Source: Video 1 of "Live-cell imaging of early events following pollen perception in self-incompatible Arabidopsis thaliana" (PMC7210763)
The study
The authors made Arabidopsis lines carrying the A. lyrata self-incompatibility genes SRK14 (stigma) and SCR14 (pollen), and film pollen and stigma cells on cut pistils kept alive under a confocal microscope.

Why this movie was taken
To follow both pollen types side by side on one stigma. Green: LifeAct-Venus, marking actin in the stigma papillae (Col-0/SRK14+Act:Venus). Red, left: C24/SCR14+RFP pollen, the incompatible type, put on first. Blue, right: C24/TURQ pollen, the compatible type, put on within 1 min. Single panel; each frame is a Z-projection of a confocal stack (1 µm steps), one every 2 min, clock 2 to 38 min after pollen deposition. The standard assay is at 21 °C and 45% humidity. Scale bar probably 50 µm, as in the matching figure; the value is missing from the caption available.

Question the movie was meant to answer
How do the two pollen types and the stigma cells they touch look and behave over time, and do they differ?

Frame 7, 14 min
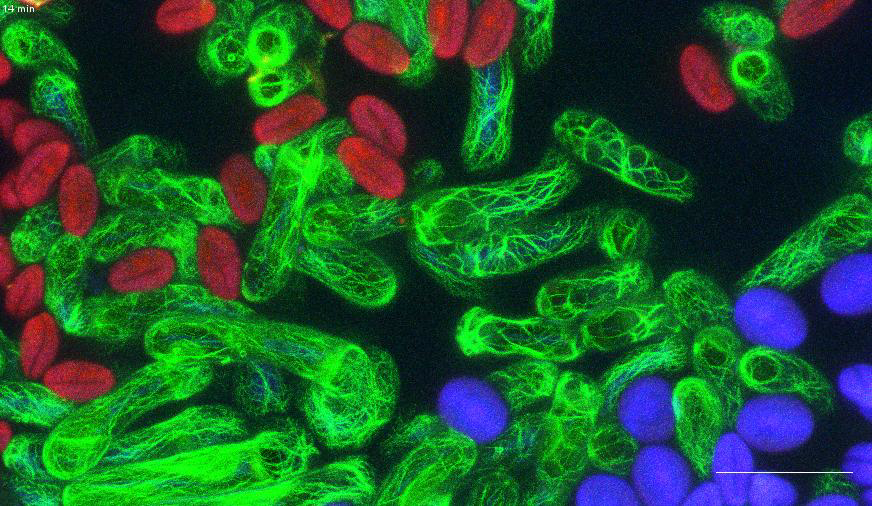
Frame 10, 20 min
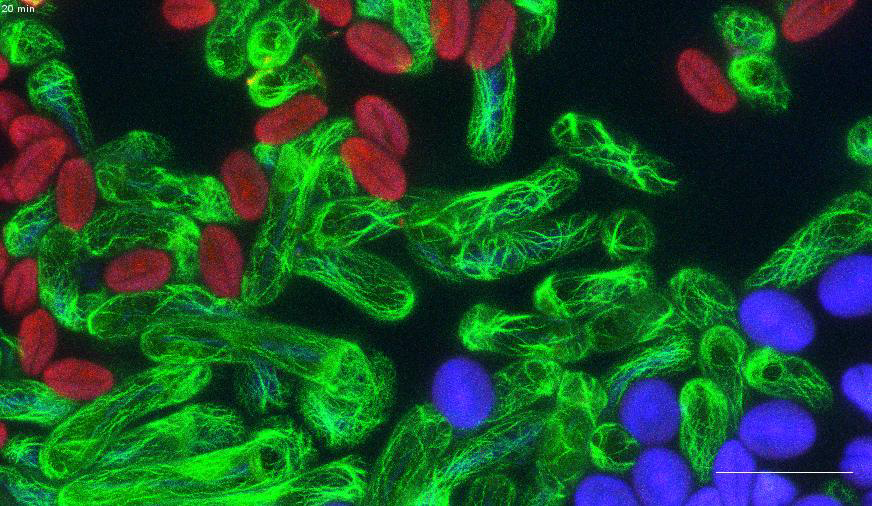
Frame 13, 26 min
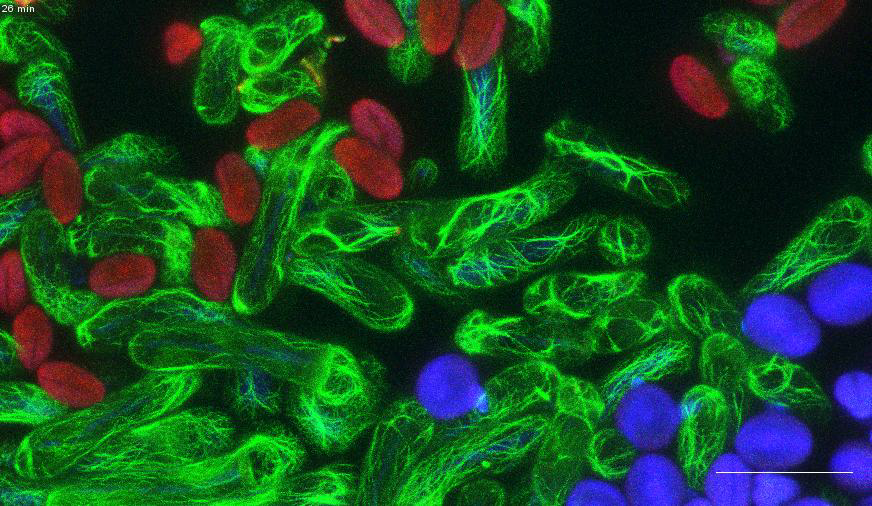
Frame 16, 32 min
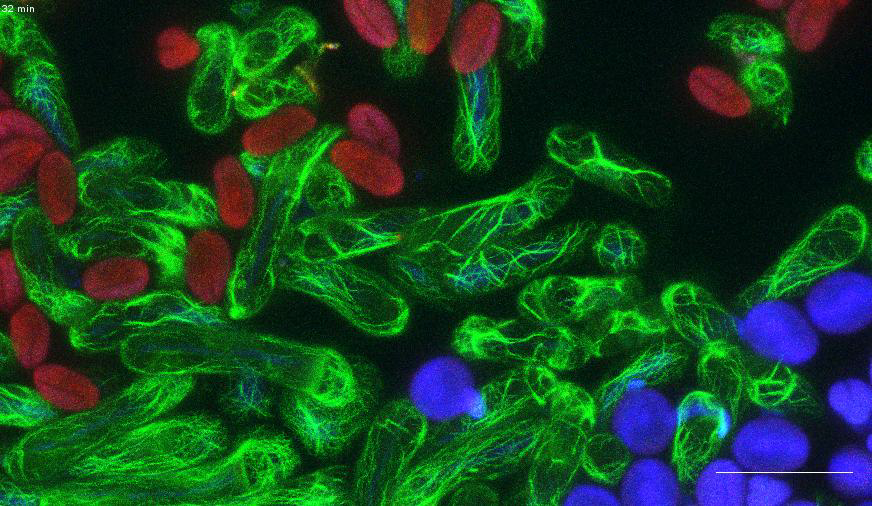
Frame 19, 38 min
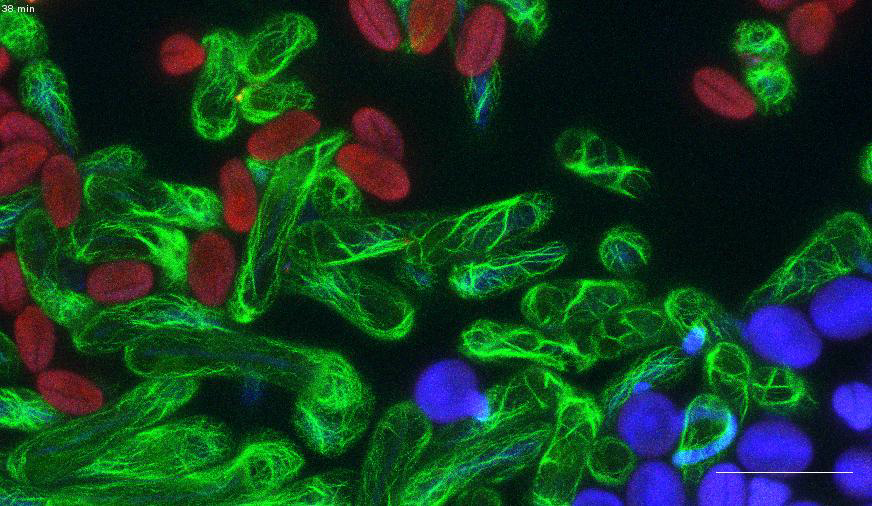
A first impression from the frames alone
A second TURQ outgrowth may sit on a grain that already has a tube. Seen: by 26 min a small bright TURQ cap lies at the upper edge of the grain, facing another papilla. It moves with the grain and persists through 38 min without clear extension, while the first tube goes on to circle its papilla. Established: Arabidopsis pollen has three apertures and normally sends out one tube. Inference: a second aperture may have started to open where the grain touches a second papilla and then stalled once the first tube took over. That would be winner-takes-all choice between two contacts. A tip from a hidden grain or tube could look the same.

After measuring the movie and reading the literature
Two pollen grains each show two outgrowths
In two films of pollen on living stigmas, 2 of about 20 germinated grains seem to have a long tube at one stigma cell and a short bud, which stopped lengthening in view, at a second stigma cell.

What cannot be tested comes first. The movies are Z-projections, so continuity of bud and grain in depth is unproven. There is no pollen polarity marker, and two grains cannot show competition.

A pollen grain on a stigma normally makes one tube. Here a round compatible grain lies between two papillae. From about 20 min a tube leaves its right side and nearly circles the right-hand papilla by 38 min. At 26 min a second bright TURQ bud appears about 100 degrees away, against the upper papilla. It grows from 91 to 174 px in 4 min, then stays at 153-168 px. The observation is confirmed, from frame 13 rather than 12.

Whose bud is it? It keeps its place on the rim with no dark gap, nothing blue leads to it, and no hidden grain shows. But the papilla moves with the grain and the bud appears abruptly. I put same-grain ownership at about 0.75.

The strongest support is a second grain, in file s5. It touches two papillae and has a pointed stub at one contact from 16 min, which stops at about 10 px (3.7 µm). A full tube emerges on its other side from 18 min. By eye this is 1 of about 17 germinated grains there, and 1 of 3 here: 2 of about 20. Another suspected double was two overlapping grains.

'Stalled' is less secure than 'present'. A neighbour's only outgrowth also levels off in projection, as a tube turning downward would. Against a buried tube, papilla blue stays flat. Papilla actin does not gather at either bud, whereas the paper finds it in 22 of 24 contacted papillae. That fits no penetration, but also weakens the case that the bud is a true germination site.

The proposed cause is untested. The earlier outgrowth won in one grain and lost in the other, so 'the first tube takes over' is not a rule. The aperture explanation is disfavoured: Arabidopsis tubes break out independently of apertures, mainly at the papilla contact. Two contacts setting two sites is simpler, and is inference.

The source paper does not describe this in the passages, figures and supplements examined. The nearest work reports rare second tubes and arrested bulges in vitro. What remains new is the setting: near-simultaneous outgrowths at two stigma contacts, in two grains. The deciding tests are the original Z-stacks, then a ROPGEF or calcium marker in bridging against single-contact grains.

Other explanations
1. A real second outgrowth that did not stall but turned down in Z: about 0.3 if the cap is this grain's. FOR: the left grain's only outgrowth also levels off in projection (186 px in frame 13, 246 in frame 14, 300-321 in frames 16-19). AGAINST: blue in the upper papilla does not rise (62 before, 58-66 after). Not decisive at depth.

2. Tip of a tube from a hidden grain: about 0.2. FOR: sudden onset, cap brighter than the grain, no actin response. AGAINST: no lead-in streak, no crescent, no further growth, stays on the rim.

3. Cytoplasm or coat exuded at the contact: about 0.05. FOR: rounded, static, no actin response. AGAINST: stable brightness while the same grain feeds a growing tube.

4. Focus, drift, display or compression artefact: under 0.01. Seven consecutive frames, high contrast.

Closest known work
Nearest: PMC4404733 (opened). In vitro Arabidopsis pollen, rare events (under 3.3%): a bulge without elongation, and a second tube from one grain, starting after the first had arrested (new signal 69 min after first bulging). Same: two outgrowths on one grain, one arrested. Differs: in vitro, no papillae, tens of minutes apart. Left as new: two outgrowths within about 2-6 min, each at a papilla contact on a living stigma, in 2 grains.

PMC12043234 (opened): emergence independent of apertures and set by papilla contact. Same: a mechanism for contact-set sites. Differs: no two-contact grain in the passages read.

PMC5225640 (opened): cites genotypes with multiple germination sites (pme48; partial complementation of sec3a). Differs: mutants.

PMC11712023 (opened): pollen polarity; no double outgrowth in the passages read.

PMC7210763 (source): not described in what was read.

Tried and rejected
Co-movement as proof of ownership: fails, the papilla moves equally. Gap test at the rim: no gap, but overlap in projection could fill one. Hidden-grain halo: none, though an exactly aligned grain would be missed. Papilla blue as a sign of a buried tube: flat. Papilla actin at the bud: no rise in either grain. Left-grain fit failed at frame 9, so used only from frame 13. A second suspected double in s5 (lower left) is two overlapping grains.

